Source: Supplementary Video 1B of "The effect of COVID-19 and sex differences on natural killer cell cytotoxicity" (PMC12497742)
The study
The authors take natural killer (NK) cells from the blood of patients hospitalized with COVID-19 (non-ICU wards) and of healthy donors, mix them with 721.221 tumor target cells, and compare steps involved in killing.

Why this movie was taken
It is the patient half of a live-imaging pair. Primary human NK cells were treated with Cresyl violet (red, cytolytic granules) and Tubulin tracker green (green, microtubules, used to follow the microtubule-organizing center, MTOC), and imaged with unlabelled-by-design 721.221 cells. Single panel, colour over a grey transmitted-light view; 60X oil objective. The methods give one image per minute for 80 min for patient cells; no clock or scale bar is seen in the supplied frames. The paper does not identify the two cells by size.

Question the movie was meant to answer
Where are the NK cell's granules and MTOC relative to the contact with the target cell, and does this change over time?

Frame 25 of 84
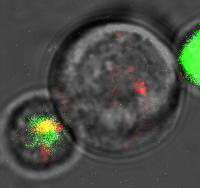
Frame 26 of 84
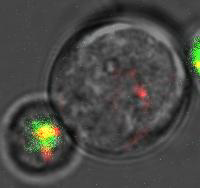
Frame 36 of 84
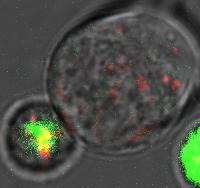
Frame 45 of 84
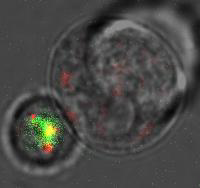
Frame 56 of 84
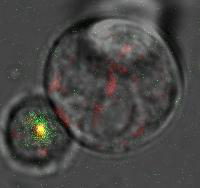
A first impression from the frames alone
Target acidic pool disperses while cortical patches appear, then regathers as a streak. Seen: the deep patch is compact at frames 25-29, weak and scattered at frames 31-43, and rebuilds into a streak from about frame 50. During the dispersed phase, patches strengthen at the contact and on the nearby margin. Established: calcium entry through membrane wounds, including perforin pores, recruits lysosomes to the surface for repair. Inference: the target may have met a sublethal hit around frames 31-36 and repaired it, which would fit its survival. Stretching by the second cell or a changed optical section could also spread the pool, and the cortical patches persist after the streak returns, so this is not simple exchange.

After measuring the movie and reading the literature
Two separate target-cell dye patches, not one regathering
In one tumour cell held by a patient's natural killer cell, a bright dye patch fades while a separate band that was already present brightens elsewhere, so this film does not show one pool scattering and gathering again; why each changes, and whether any wound was repaired, is untested.

What cannot be settled comes first. This is one target cell in one plane, without z-stack, calcium, dye-entry or lysosome marker. The only other movie has almost no dye in its target: more than 10 red pixels in 8 of 52 frames, all once the NK cell abuts the measuring window. Repair, and the cause of any change, are untested.

The first reader proposed that a target's acidic pool scatters, decorates the cortex near the NK cell, then gathers again as a streak, perhaps after a sublethal hit. Several pieces are in the pixels. A compact deep patch fades from a peak of about 126 to 10 between frames 26-30 and 40-44. Contact and left-margin patches strengthen, and a streak grows from about frame 45.

The regathering is not there. Patch and streak windows both hold red in 31 of 31 frames from 9 to 39, a valley separates them in 13 of 13 profiled frames, and the streak window holds red in 76 of 76 frames from 9 to 84. They lie 25-30 pixels apart and make two tracks. A second structure brightened after the first had faded.

Whether the first one spread is undecided. At 34-37 red outside the patch is up by roughly what the patch had lost, but within scatter and dependent on the mask; at 40-44 no gain remains. The cortical timing is loose: the left patch peaks at 49-53, and contact red existed before the proposed event.

I favour, at about 55%, different parts of a deforming cell lying in the imaged plane, together with brightness changes shared by both cells. Only 3 of 58 frame steps show target red, NK red and NK green all falling below 0.8, and one is 39 to 40, when the patch goes. Detrended target red follows NK green with rho 0.63. Against this, the NK rim is steady and coupling within 26-60 is weak, the texture break at 36-40 is unexceptional, 9th of 51, and weak red returns to the patch window in 8 late frames. Real organelle movement without a wound remains a fair rival at 30%.

One NK granule reaches the interface at 31-33 and a red patch lies there from 35: a single unmarked event.

Figure 4A shows the target's red without comment; the passages read concern NK granules. Target lysosomes moving to a killer-cell contact are known from melanoma with specific markers. Nothing established here adds to that.

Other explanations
1. Real organelle movement, partial spread or dye gain in the target without a wound: about 30%. For: non-patch red at 34-37 could hold the red lost by then; mobile puncta near the patch at 34, 36, 38; streak growth beyond the shared factor. Against: no gain at 40-44; mask-dependent.
2. Sublethal perforin hit with lysosome repair: about 4%. For: NK granule at the contact at 31-33, diffuse at 34, interface patch from 35 (1 event). Against: earlier contact red; bottom patch already strong at 28-30 (peak 43-63); patches last 20 or more frames and the left one peaks late. Tests needed (calcium, dye entry, CD107a) cannot be run here.
3. Contact patch made by dye from the NK granule: about 20%, for that patch only; same 1 event, same lack of marker.
4. Bleaching or display scaling alone: under 3%, since patch and streak change in opposite directions.

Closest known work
PMC4785227 (passages opened): melanoma targets move late endosomes/lysosomes to the cytotoxic T-cell contact within minutes, with perforin degradation and reduced pore formation. Same: target acidic organelles at a killer-cell contact. Differs: T cells, melanoma, CD107a-GFP and functional tests; its EBV-B target line JY showed no detectable constitutive lysosome exposure. Left as new here: only an unmarked, single-cell sequence of dye changes, with no established event. Abstracts only: PMC13396504 (tumour repair of perforin damage), PMC8755444 (calcium-dependent lysosome exocytosis in wounded epithelium), PMC11850619 (acid weakens perforin).

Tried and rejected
Duplicate frames: none flagged. Streak as relocated patch: two coexisting structures. Mass balance as proof against spreading: withdrawn for 34-39, holds only at 40-44, which is also a shared dip. Texture break at 36-40 as proof of a section change: withdrawn, 9th of 51. "Patch never returns": withdrawn, weak red in 8 later frames. Large stage focus jump: NK rim steady. Shared brightness as the whole story: bottom patch does not follow NK red and coupling within 26-60 is weak. Fixed windows do not follow the stretched target at 36-38.

